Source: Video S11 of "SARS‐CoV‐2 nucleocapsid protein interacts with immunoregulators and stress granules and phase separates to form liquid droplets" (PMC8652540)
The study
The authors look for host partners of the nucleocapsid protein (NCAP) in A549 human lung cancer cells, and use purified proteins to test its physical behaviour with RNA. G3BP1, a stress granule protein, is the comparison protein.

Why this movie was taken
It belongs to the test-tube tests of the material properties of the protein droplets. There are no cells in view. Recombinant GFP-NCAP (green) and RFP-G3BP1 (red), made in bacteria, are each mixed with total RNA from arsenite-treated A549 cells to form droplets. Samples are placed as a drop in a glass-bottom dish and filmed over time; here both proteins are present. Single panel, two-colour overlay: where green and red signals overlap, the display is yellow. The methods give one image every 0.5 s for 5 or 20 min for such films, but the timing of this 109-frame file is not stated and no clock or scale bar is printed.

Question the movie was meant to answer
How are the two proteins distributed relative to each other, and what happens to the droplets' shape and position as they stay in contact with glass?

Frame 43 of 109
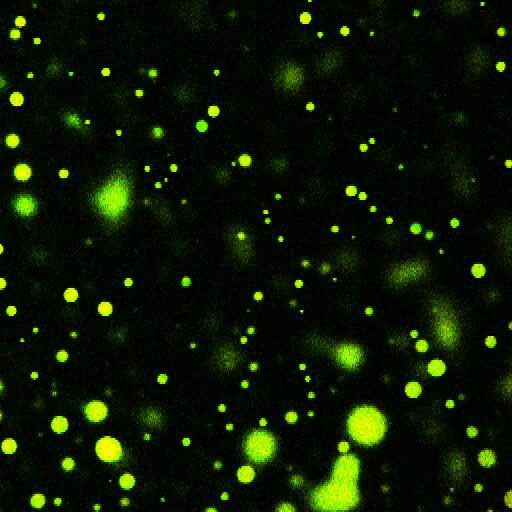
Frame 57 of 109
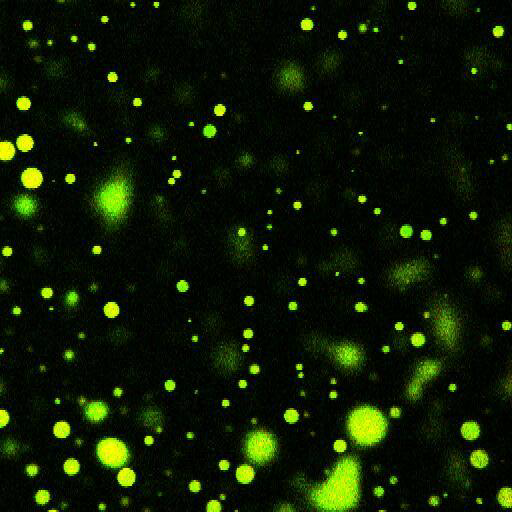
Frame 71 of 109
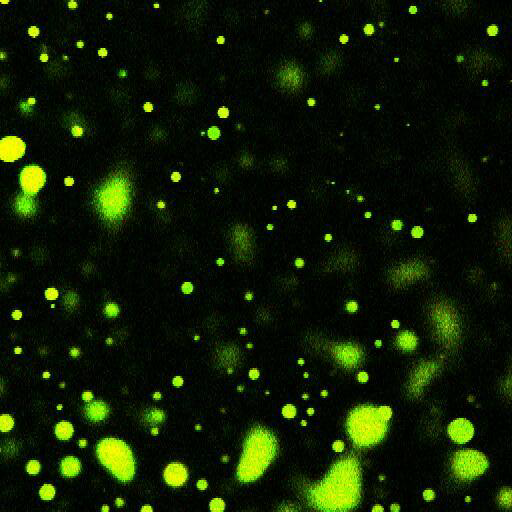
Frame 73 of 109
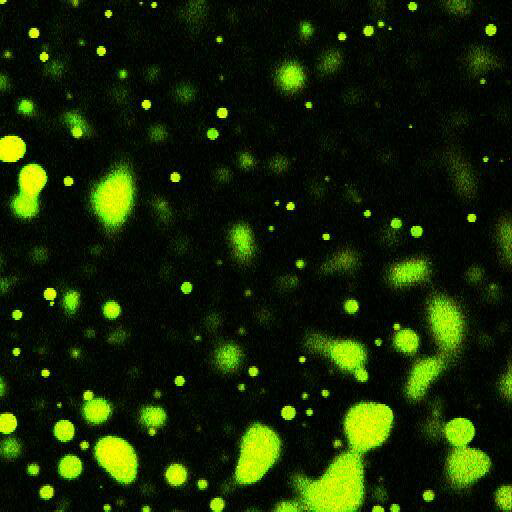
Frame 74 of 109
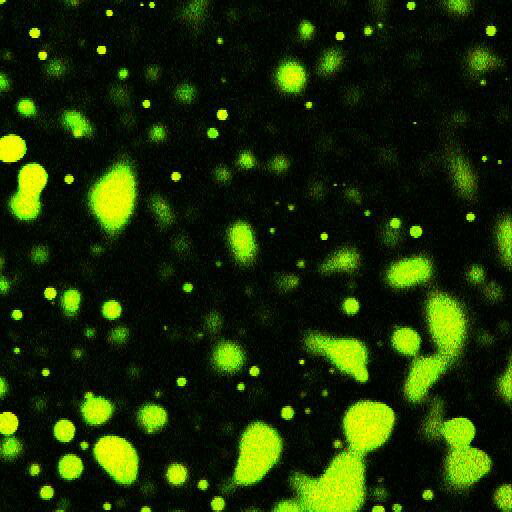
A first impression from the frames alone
Some free droplets stay G3BP1-poor while neighbours do not, and they may be the longest residents. Several sharp, free droplets look clearly NCAP-dominated beside neighbours that carry both signals. The one above centre-left can be followed from about frame 43 to 87 with little displacement, and a G3BP1-poor patch remains there late. These droplets seem to drift slowly, whereas newcomers at the left edge (about frames 41-65) look G3BP1-rich. Inference: the ratio may record cumulative RFP bleaching, so residence time sets the colour. If so, G3BP1 is not exchanging quickly with solution or other droplets; fast exchange would level the differences. The alternative is true compositional variety set at formation. Either reading says that droplets keep individual identities.

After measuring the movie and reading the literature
A few droplets keep their own colour
Four of 114 followed droplets in a mixture of viral nucleocapsid and stress-granule protein G3BP1 carried only about 0.6-0.7 of the expected red G3BP1 signal from when they came into view, and one other droplet was red-poor on one side at both the start and the end of the movie; this suggests slow mixing of the red protein, but the cause and the timescale are untested.

Three limits come first. The frame interval is unknown, nobody bleached a droplet on purpose, and the best example was not tracked while out of focus. The cause of what follows is therefore untested.

The first reader saw a few free droplets greener than their neighbours and suggested that time under the laser sets the colour. The droplets are real; that clock is not supported.

I used S10 and S9, which proved to be the red and green channels of this recording. After allowing for frame, place and size, 4 of 114 long tracks stand apart at 0.6-0.7 of the expected red. Three match the reader's places and are as sharp as their neighbours. On glass, in unclipped frames, two are still low: red 0.53 and 0.66 of neighbours. A third has only a weak deficit at its place, and the fourth was not followed.

All four were red-poor when first seen. Droplets present since frame 1 include some of the reddest, and later arrivals are if anything less red. Red does not follow track duration or speed.

The late patch is a separate droplet, present from frame 1. At the start one side has 0.52 of the red of the other; at the end about 0.66. Its final red-to-green gradient, 0.22, exceeds that of other patches (95th percentile 0.093). This is one droplet, and about half of its late red contrast is shared by green and may be optical.

This suggests that G3BP1 mixes slowly within and between these droplets. Some measurements go the other way. Droplet 291 is also uneven in red, but most of that contrast fades in about 20 frames, by mixing or by turning. Red in 231 and 304 rises after first sight, while they also come into focus. The one separate field, S6, shows no such class, but that test is weak.

How the difference began is inference. Bleaching before recording fits the nearly straight edge and the loss of both colours. Fusion of an NCAP-rich droplet with a mixed one is the main rival, since the authors mix separately formed droplets.

In the text and Fig. 6 the paper reports colocalization and liquid-like wetting, not exchange; its Fig. S8 and S9 were unavailable. Slow N in N/RNA droplets is published, so what is new is a hint for G3BP1. Half-bleaching red, with timing recorded, would decide it. S9 and S10 should not be read as single-protein samples.

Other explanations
1. Composition set by origin (about 30%): for Fig. 6C the authors mix GFP-NCAP and RFP-G3BP1 droplets, so an NCAP-rich droplet fused to a mixed one could look two-sided. For: needs no bleaching; 291 also has an internal red gradient (dipole 0.32). Against: green is lower, not higher, in the two landed patches (0.77x, 0.82x). No such fusion was observed. This rival also needs slow mixing.
2. In-view residence bleaching as source (about 3%): contradicted by red-poor arrivals and red-rich residents. Exposure above or below the plane before arrival was not tested.
3. Display, focus or shading artefact (about 7%): red alone shows the effect, edges are equally sharp for 3 of 3 outliers checked, and it persists in unclipped frames. But in control patches red and green gradients vary together (slope 1.06), and the two-sided droplet has a green gradient of 0.21 (control 95th percentile 0.11) beside a red one of 0.41, so about half of its late red contrast may be optical.
4. A gel-like region excluding G3BP1 (about 10%): not tested.

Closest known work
Nearest: PMC7820290 (opened). N + RNA droplets recover only about 12% in 2 min after full or partial bleaching, fuse slowly and take up soluble N very slowly. Same: slow exchange and internal mixing in N/RNA droplets. Left as new: a hint of the same for G3BP1 in a mixed N/G3BP1/RNA sample, from one field and without timing.
PMC7699647 (opened): fresh N/polyU droplets recover fast; after 1 h about 60% of N is immobile. Points against slow mixing being general.
PMC9758202 (opened): deliberate half-bleaching as a test of internal mixing. Same geometry, different system.
PMC11424094 (opened): theory of exchange limits; cites a LAF-1 droplet recovering in about 4570 s.
PMC8368218 (opened): N inhibits G3BP1 phase separation; no exchange data in the passages read.
PMC11788481 (abstract only): slow sticker exchange arrests coalescence in simulation.

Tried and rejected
Residence time, track duration and drift speed as predictors of red level: none supports the idea. Focus and clipping as the cause: not supported, though part of the late contrast may be optical. Bleached region mapped from frame 1: only one droplet was two-sided; the other dim discs in frames 1-3 were small and mostly lower in green too. Internal gradients in 304 and 231: weak, with varying angles; not counted as two-sided. Not run: quantitative tracking of the two-sided droplet through frames 14-73, recovery of the outliers relative to peers at fixed focus, and a count of distinct droplets in S6. Cannot be run: diffusion rate (no timing or scale) and controlled bleaching. The first S6 measurement stopped on a script error and was rerun.

